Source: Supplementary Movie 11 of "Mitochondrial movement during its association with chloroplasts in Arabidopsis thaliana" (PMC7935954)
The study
The authors use confocal laser-scanning microscopy to film mitochondria in living Arabidopsis mesophyll cells, track them one by one, and measure distance, speed and change of direction. They compare isolated protoplasts with intact leaf cells and test drugs that disrupt the cytoskeleton.

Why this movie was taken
Most of the work uses protoplasts, so this one applies the same tracking to a palisade mesophyll cell in a leaf; no drug is mentioned. Mitochondria carry Citrine, a yellow fluorescent protein with a mitochondrial targeting sequence (MTS-Citrine); chloroplasts are seen by chlorophyll autofluorescence. The colours of this movie are not given in the text available; from the frames, mitochondria appear yellow and chloroplasts green, over a grey background that is probably bright field. Numbered coloured circles and lines are added tracking marks (the paper tracks with MTrackJ), not fluorescence. Single panel, 120 frames, one every 0.25 s; printed clock 0.00 to 29.75 s. Scale bar 10 µm.

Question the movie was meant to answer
How do individual mitochondria move in an intact leaf cell over about 30 s, and where are they relative to the chloroplasts?

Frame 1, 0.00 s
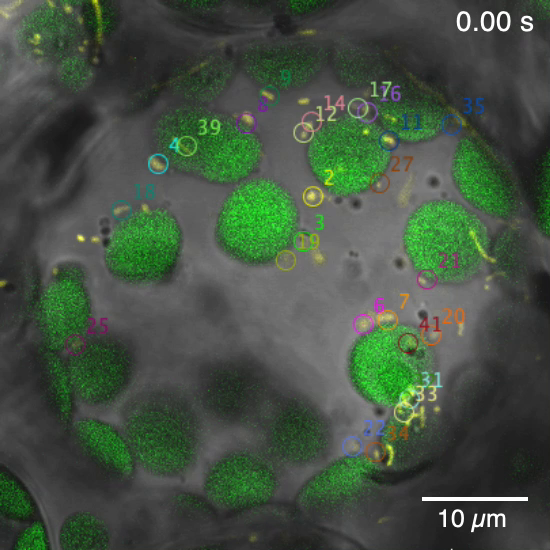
This is a palisade mesophyll cell in a leaf, where a large central vacuole normally confines the organelles to a thin layer of cytoplasm beneath the plasma membrane. Chloroplasts fill much of that layer, so mitochondria must travel through the gaps between them or across their surfaces. In plant cells generally, myosin XI motors on actin filaments drive most long-range mitochondrial movement, while thermal jostling and tethering produce small wiggles. Closeness to chloroplasts matters because photorespiration passes glycine from peroxisomes to mitochondria, and mitochondria release CO2 that chloroplasts can refix. The tracking asks how each mitochondrion divides its time between travelling and lingering, and whether it lingers beside chloroplasts.

At the start, chloroplasts about 7 µm across lie face-on over the cell's surface and edge-on along its sides, as expected of a peripheral layer. MTS-Citrine marks mostly separate mitochondria, spots or short rods around 1 µm long, with a few longer threads, one lying over a chloroplast at the cell's flank. Many tracked mitochondria sit at chloroplast margins (12, 14, 6, 7, 21), while 2 occupies a gap between two chloroplasts. One optical section cannot prove contact, and a single frame cannot show which mitochondria are moving.

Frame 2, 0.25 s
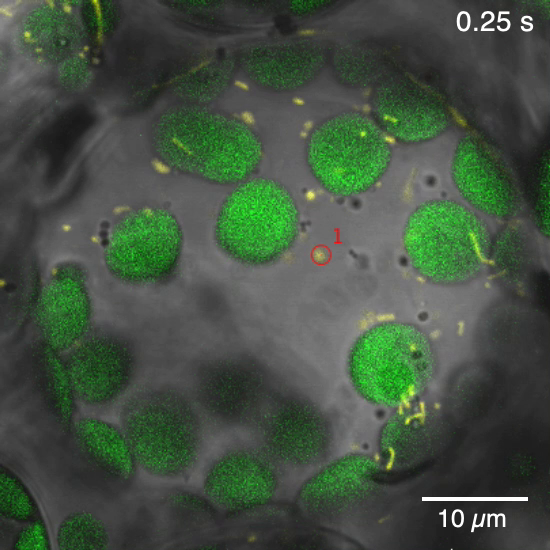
Mitochondria in this one cell are already behaving in two ways: a few travel quickly while many neighbours stay put. The rod marked 9 has left its place and most likely reappears about 2.6 µm away, still in the cytoplasm between chloroplasts. That is roughly 10 µm/s along its own long axis, as expected if it is being pulled along an actin track, though neither actin nor myosin is labelled. At the opposite flank, a small free mitochondrion jumps about 1.6 µm while its neighbour barely moves, so streaming of the whole cytoplasm is unlikely to explain it. Another rod near 9 advances only about 0.5 µm.

Mitochondria 11, 12 and 14 hold position at chloroplast margins, while 2 and the newly tracked 1, both off the chloroplast surfaces, shift only slightly. Tethering or simple lack of motor engagement could both explain this. Chloroplasts hardly move, so they act as near-fixed obstacles on this timescale. One interval cannot yet link lingering to chloroplast contact.

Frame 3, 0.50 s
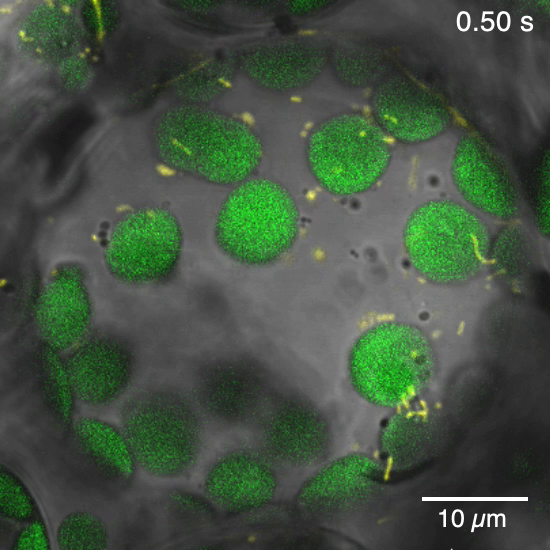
Fast travel now persists in a few mitochondria. The rod probably corresponding to 9 advances another 1.6 µm or so in its earlier direction, about 6–7 µm/s, and reaches a chloroplast at the cell's edge. Two successive steps along one path fit motor-driven transport better than diffusion. The fast mitochondrion at the opposite flank is no longer where it was; a faint spot closer to the cell wall may be the same one leaving the focal plane.

At the lower flank, a thread-like mitochondrion straightens and slides nearly 1 µm along its length. Two dark, unlabelled bodies nearby probably shift about 1 and 2 µm broadly the same way, while small mitochondria beside them hardly move. This suggests selective pulling, perhaps on shared actin tracks, though local streaming remains possible.

Mitochondrion 1 drifts only about 0.3 µm despite lying free of chloroplasts, and the cluster wedged between two chloroplasts holds its arrangement. Chloroplast contact is therefore not needed for slow movement.

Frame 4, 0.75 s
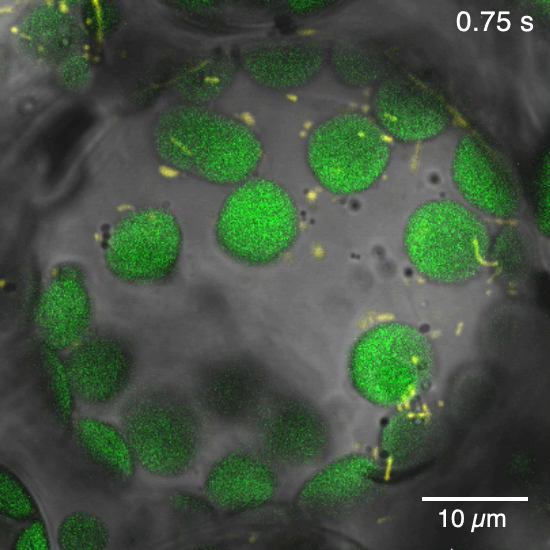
The fast rod, probably 9, keeps travelling instead of stopping at the chloroplast it had reached. It moves another 1.3 µm across that chloroplast in projection, at about 5 µm/s. Its path stays nearly straight, but its long axis swings by roughly 30°, so the rod pivots while it advances. That fits a mitochondrion pulled along a track, probably actin, while being attached at only part of its length. It also suggests that reaching a chloroplast does not by itself capture a mitochondrion.

A second traveller, a faint thread between chloroplasts, slides about 1.6 µm along its length and its leading end reaches a chloroplast margin. At the lower flank, the thread that slid earlier now hardly moves, as if it had paused.

Several dark, unlabelled bodies, perhaps other organelles, shift about 1 µm, yet mitochondrion 1 a few micrometres away stays within about 0.3 µm. Selective transport explains this more easily than shared streaming, unless they lie at different depths. Mitochondria at most chloroplast margins and in the wedged cluster also hold position.

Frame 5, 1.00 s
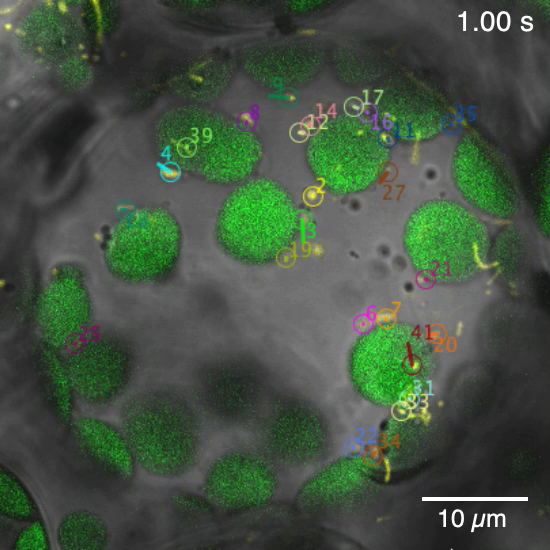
The fast rod keeps travelling across the chloroplast at the cell's edge, advancing another 1.4 µm or so (about 5–6 µm/s) while its axis tilts. This is again better explained by motor pulling than by diffusion. Marker 9, which enclosed this rod at 0.00 s, now lies on a second rod that began about 3 µm away and has crept only about 1 µm. The 1.9 µm line behind the marker therefore joins two mitochondria and is not a real displacement.

The faint thread that had reached a chloroplast margin slides nearly 1 µm farther and now overlaps it in projection. Mitochondria 3 and 27 creep about 0.7 µm along chloroplast edges, so a marginal position still permits movement, and 41 has moved about 2 µm across its chloroplast's face since the start. By contrast, 4 is slowing: its steps shrink from about 0.5 µm to 0.3 µm or less as it meets a chloroplast margin.

Mitochondria 2, 12 and 14, and the former 1, now unmarked, barely move. Two nearby dark bodies appear to move more than 1 µm in different directions, which argues against uniform streaming.

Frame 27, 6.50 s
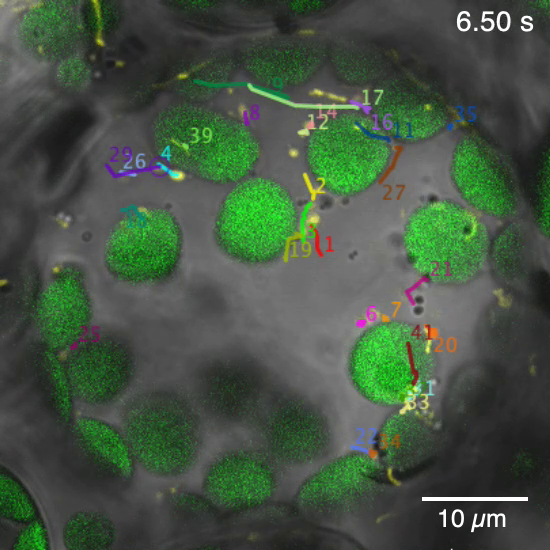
Mitochondria that seemed parked have started to travel, so travelling and lingering are states that individuals switch between, not fixed classes. Mitochondrion 2, almost still at first, has left the gap between two chloroplasts. The spot that is probably 2 moved about 1.6 µm between 6.00 and 6.25 s, then slowed, as if a motor had engaged briefly. Mitochondrion 11 has slid about 3 µm along its chloroplast's edge, and 21 has left its margin, so any tether there must be reversible.

Mitochondrion 9 has gone the way of the earlier fast rod, about 10 µm beside the row of chloroplasts, and an unmarked mitochondrion overtook it there at roughly 9 µm/s around 1.5–2 s. Mitochondrion 17, very faint, ran about 11 µm onto part of the same route, and another small one followed it after 5.25 s. Different speeds on one route suggest a common actin bundle with separate motor engagement, and neighbour 16 shifts only about 1 µm, which argues against bulk streaming. Mitochondria 1, 3 and 19 shift a few micrometres broadly the same way, so local flow remains possible there.

The thread over the flank chloroplast slid off it and bent into a hook by about 3 s; the curl there now is probably another mitochondrion. Mitochondria 6, 7, 12 and 14 remain at chloroplast margins, and chloroplasts stay nearly fixed.

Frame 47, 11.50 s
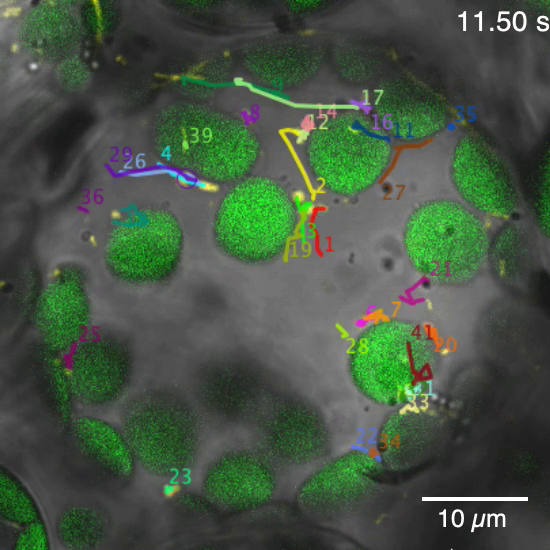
Mitochondria are now travelling, stopping and regrouping in the spaces between chloroplasts. Mitochondrion 2 ran about 7 µm in a nearly straight line, turned sharply and covered roughly another 2 µm to join 12 and 14, which have only wiggled at their chloroplast's margin. It may have switched actin filaments and then stopped or become tethered.

Mitochondria 4, 26 and 29 followed one overlapping route to the edge of a chloroplast, although MTS-Citrine is faint beneath much of 26 and 29. This is a second sign of a shared track, probably an actin bundle. Mitochondria 1, 3 and 19 have converged in the gap that 2 vacated. Between 10.25 and 11.25 s, 1 edged sideways by about 0.6 µm while 3 and 19 stayed, which weakens local flow as the explanation there.

Mitochondrion 27 extended its path about 3 µm along a chloroplast edge, whereas 9 and 17 ended only about 1 µm from their earlier positions. Mitochondria 7, 21 and 41 doubled back near the chloroplasts. Chloroplast margins therefore host both pauses and travel, while chloroplasts themselves barely move.

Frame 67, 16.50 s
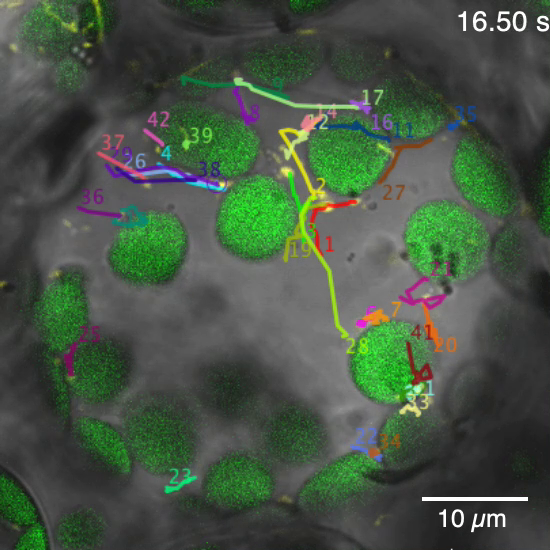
The group of mitochondria between two chloroplasts is dispersing even as new ones arrive, so a resting place is shared and temporary. Mitochondrion 28 left the edge of its chloroplast and crossed about 10 µm of open cytoplasm in roughly 2 s, until 12.75 s, at about 5 µm/s; it then crept another 3 µm into the gap where 1, 3 and 19 had converged. The bending run fits directed, probably actin-based transport, though MTS-Citrine is so faint on the way that its identity rests partly on the track. Meanwhile 1 moved about 3 µm along a chloroplast margin, apparently followed by 19, while 3 moved about 2.5 µm another way, so one local current cannot explain all three.

Mitochondrion 38 left the stop of 4, 26 and 29 and ran about 8 µm back along their route by 13.75 s, while 37 entered it from the far end. Two-way traffic suggests actin filaments of opposite polarity lying side by side, and argues against one current. Mitochondrion 12, which had only wiggled, left 14 by about 2.5 µm, while 11 moved nearly 4 µm toward 14. Mitochondria 6, 7 and 14 stay local and chloroplasts barely shift, though several dark, unlabelled bodies now overlap the chloroplast near 21.

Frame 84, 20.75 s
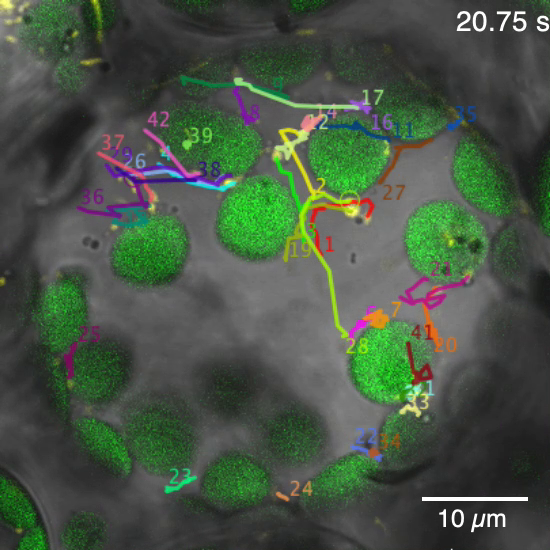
Mitochondria keep regrouping along shared routes, and the gap where 28 had arrived has emptied again. Both 28 and 19 advanced roughly 2 to 3.5 µm along the route 1 had just taken past a chloroplast margin, and had stopped beside 1 by 19.75 s. Following one path and then pausing together fits a common actin bundle, though local flow could have helped. Meanwhile 3 moved nearly 2 µm the opposite way and now sits beside 12, so a single current cannot carry them all.

Mitochondrion 42 crossed a chloroplast's face in projection and merged with the 4, 26, 29 and 38 route, while 37 turned off it by 2 to 3 µm toward the next chloroplast. That pattern suggests a branching or crossing actin network.

Mitochondrion 21 moved about 3 µm to a new place on the margin of the chloroplast it had started beside, so leaving a margin does not rule out return. Mitochondrion 20 moved toward the vacated place, and 6 slid nearly 2 µm along its margin. Mitochondria 7, 14 and 16 remain local, so margins are stopovers of variable length.

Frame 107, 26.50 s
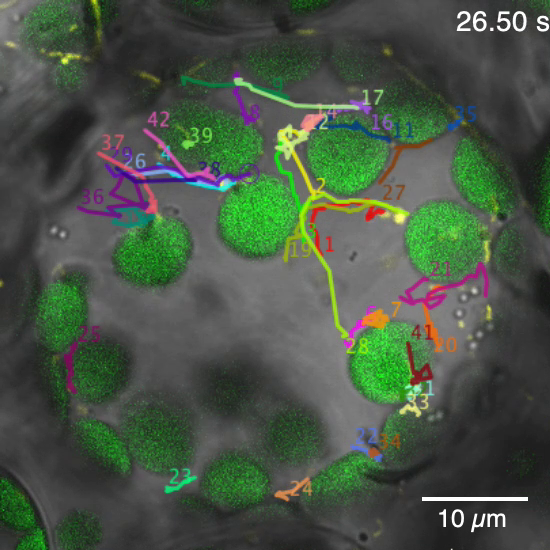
A mixed stream now passes one chloroplast: from about 21.25 s, bright mitochondria and several round, unlabelled bodies move together over its outer flank and into the cytoplasm beside the cell wall, with the leading ones covering roughly 2–2.5 µm/s. The chloroplast stays sharp and in place, so shared transport, by local streaming or along one actin bundle, explains this better than a focus shift. Mitochondrion 21 rounded the same margin, turned sharply and joined that direction at only about 1.3 µm/s between 25.00 and 26.00 s.

Mitochondria that had paused together are separating, so sharing a stop does not bind them into one unit. Mitochondrion 28 ran about 5 µm to the edge of the next chloroplast by 23.75 s, 19 crept after it at about 1 µm/s, and 1 lagged behind, drifting only about 1 µm. Unequal speeds on one route fit individual motor engagement better than one current carrying all three. Mitochondrion 29, paused at the end of the route it shared with 4 and 26, moved nearly 2 µm into the gap between two chloroplasts between 25.50 and 26.50 s.

Mitochondrion 16 remains local. Tracks 6, 7 and 14 end at about 24 s, without large excursions until then, and chloroplasts barely move.

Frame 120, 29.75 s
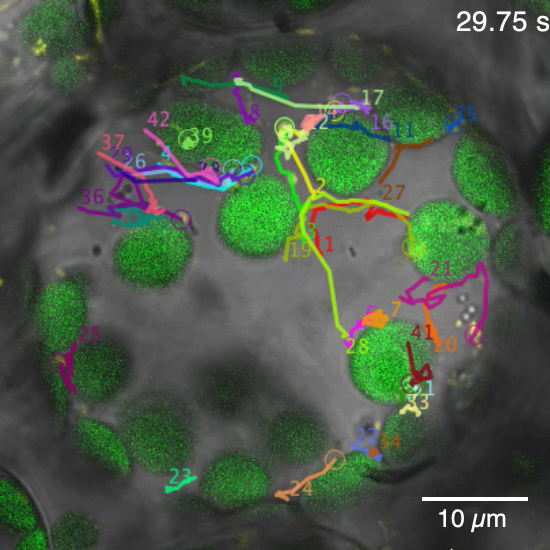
Mitochondria still use shared routes at the end of the movie, and one that lagged has caught up. Mitochondrion 1 travelled about 2.5 µm along the route of 28 and 19, drew level with 19 by about 27.25 s and reached the same chloroplast edge by 28.25 s, so its pause was temporary. Delayed following fits a persistent actin track, with each mitochondrion engaging motors in its own time. Likewise 4 followed 29 about 2 µm into the gap between two chloroplasts. Marker 19 then jumps over 2 µm along the chloroplast margin, but a MTS-Citrine signal was already there, so its identity is uncertain.

Traffic continues between chloroplast and cell wall. Mitochondrion 21 ran about 4.5 µm down this corridor between 26.00 and 28.00 s. A bright, long mitochondrion then followed, covering about 7 µm at roughly 3 µm/s, and marker 21 appears to have passed to it. Mitochondrion 24 moved about 3 µm onto a chloroplast margin. Meanwhile a group of dark, unlabelled bodies crossed a chloroplast together at roughly 4–5 µm/s, suggesting local streaming or a shared track.

Mitochondrion 16 remains local and chloroplasts barely shift. In this cell, chloroplast margins are therefore frequent stopovers, but proximity neither guarantees capture nor proves metabolic exchange.

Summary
This palisade cell keeps its chloroplasts nearly fixed in a thin cytoplasmic layer while mitochondria travel, pause and regroup around them. In other plant cells, myosin on actin drives such travel (PMC2694364); neither is labelled here. From 0 to 1 s, one rod advanced at roughly 5–10 µm/s while many neighbours barely moved. By 6.50 s, mitochondria 2, 11 and 21 had left or slid along their resting places, so pausing was reversible. By 11.50 s, 4, 26 and 29 had followed an overlapping route to a gap between chloroplasts, where MTS-Citrine signal then lingered, partly hidden by the drawn tracks; 38 ran back along that route by 13.75 s. By 12.75 s, 28 had crossed about 10 µm of open cytoplasm. It then followed the route of 1 with 19, moved ahead to the next chloroplast, and 1 caught up by 28.25 s. From about 21.25 s, a mixed stream of mitochondria and unlabelled bodies passed between one chloroplast and the cell wall. Mitochondrion 16 stayed local throughout, as did 6, 7 and 14 until their tracks ended near 24 s. Individual motor engagement on shared tracks fits this pattern best, with local streaming likely in that corridor.

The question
The movie answers it partly. Individual mitochondria in this leaf cell move by stop-and-go: short bursts of several µm/s, sharp turns and reversals separate long pauses. Many rest at chloroplast margins or in the gaps between them, but others cross open cytoplasm or, in projection, chloroplast faces. The tracks at 6.50, 20.75 and 29.75 s show this best, and the 0.00–1.00 s frames show fast and still mitochondria together. Positions are marked only once per second, and at least one track (9, in its first second) joins two mitochondria, so short bursts are best read from the mitochondria themselves. One optical section in one cell cannot prove contact or follow mitochondria out of focus. It cannot show whether chloroplasts capture mitochondria, or whether leaf cells differ from protoplasts.

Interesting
First, 1, 19 and 28 use one route at different times (15–29 s), swapping leader and follower, and 38 travels the 4, 26 and 29 route in the opposite direction. This suggests persistent tracks that can carry traffic both ways; I am fairly confident of the shared routes, less of their cause. Imaging Lifeact with MTS-Citrine, then adding latrunculin, would test it.

Second, from about 21.25 s bright mitochondria and round, unlabelled bodies pass together over one chloroplast's outer flank and along the cell wall at roughly 2–2.5 µm/s, whereas mitochondria elsewhere move one by one. A thick actin bundle or local streaming could explain it; the joint movement is clear, its cause unknown. Fast z-stacks with peroxisome and lipid-droplet markers could identify the bodies, and an inert tracer would show whether the fluid itself flows.

Third, the chloroplast below tracks 18 and 36 drifts about 1 µm over 30 s, while several others shift less. It may be loosely anchored or nudged by local traffic; the drift is fairly clear, its cause unknown. Drift-corrected tracking with and without actin disruption would help.

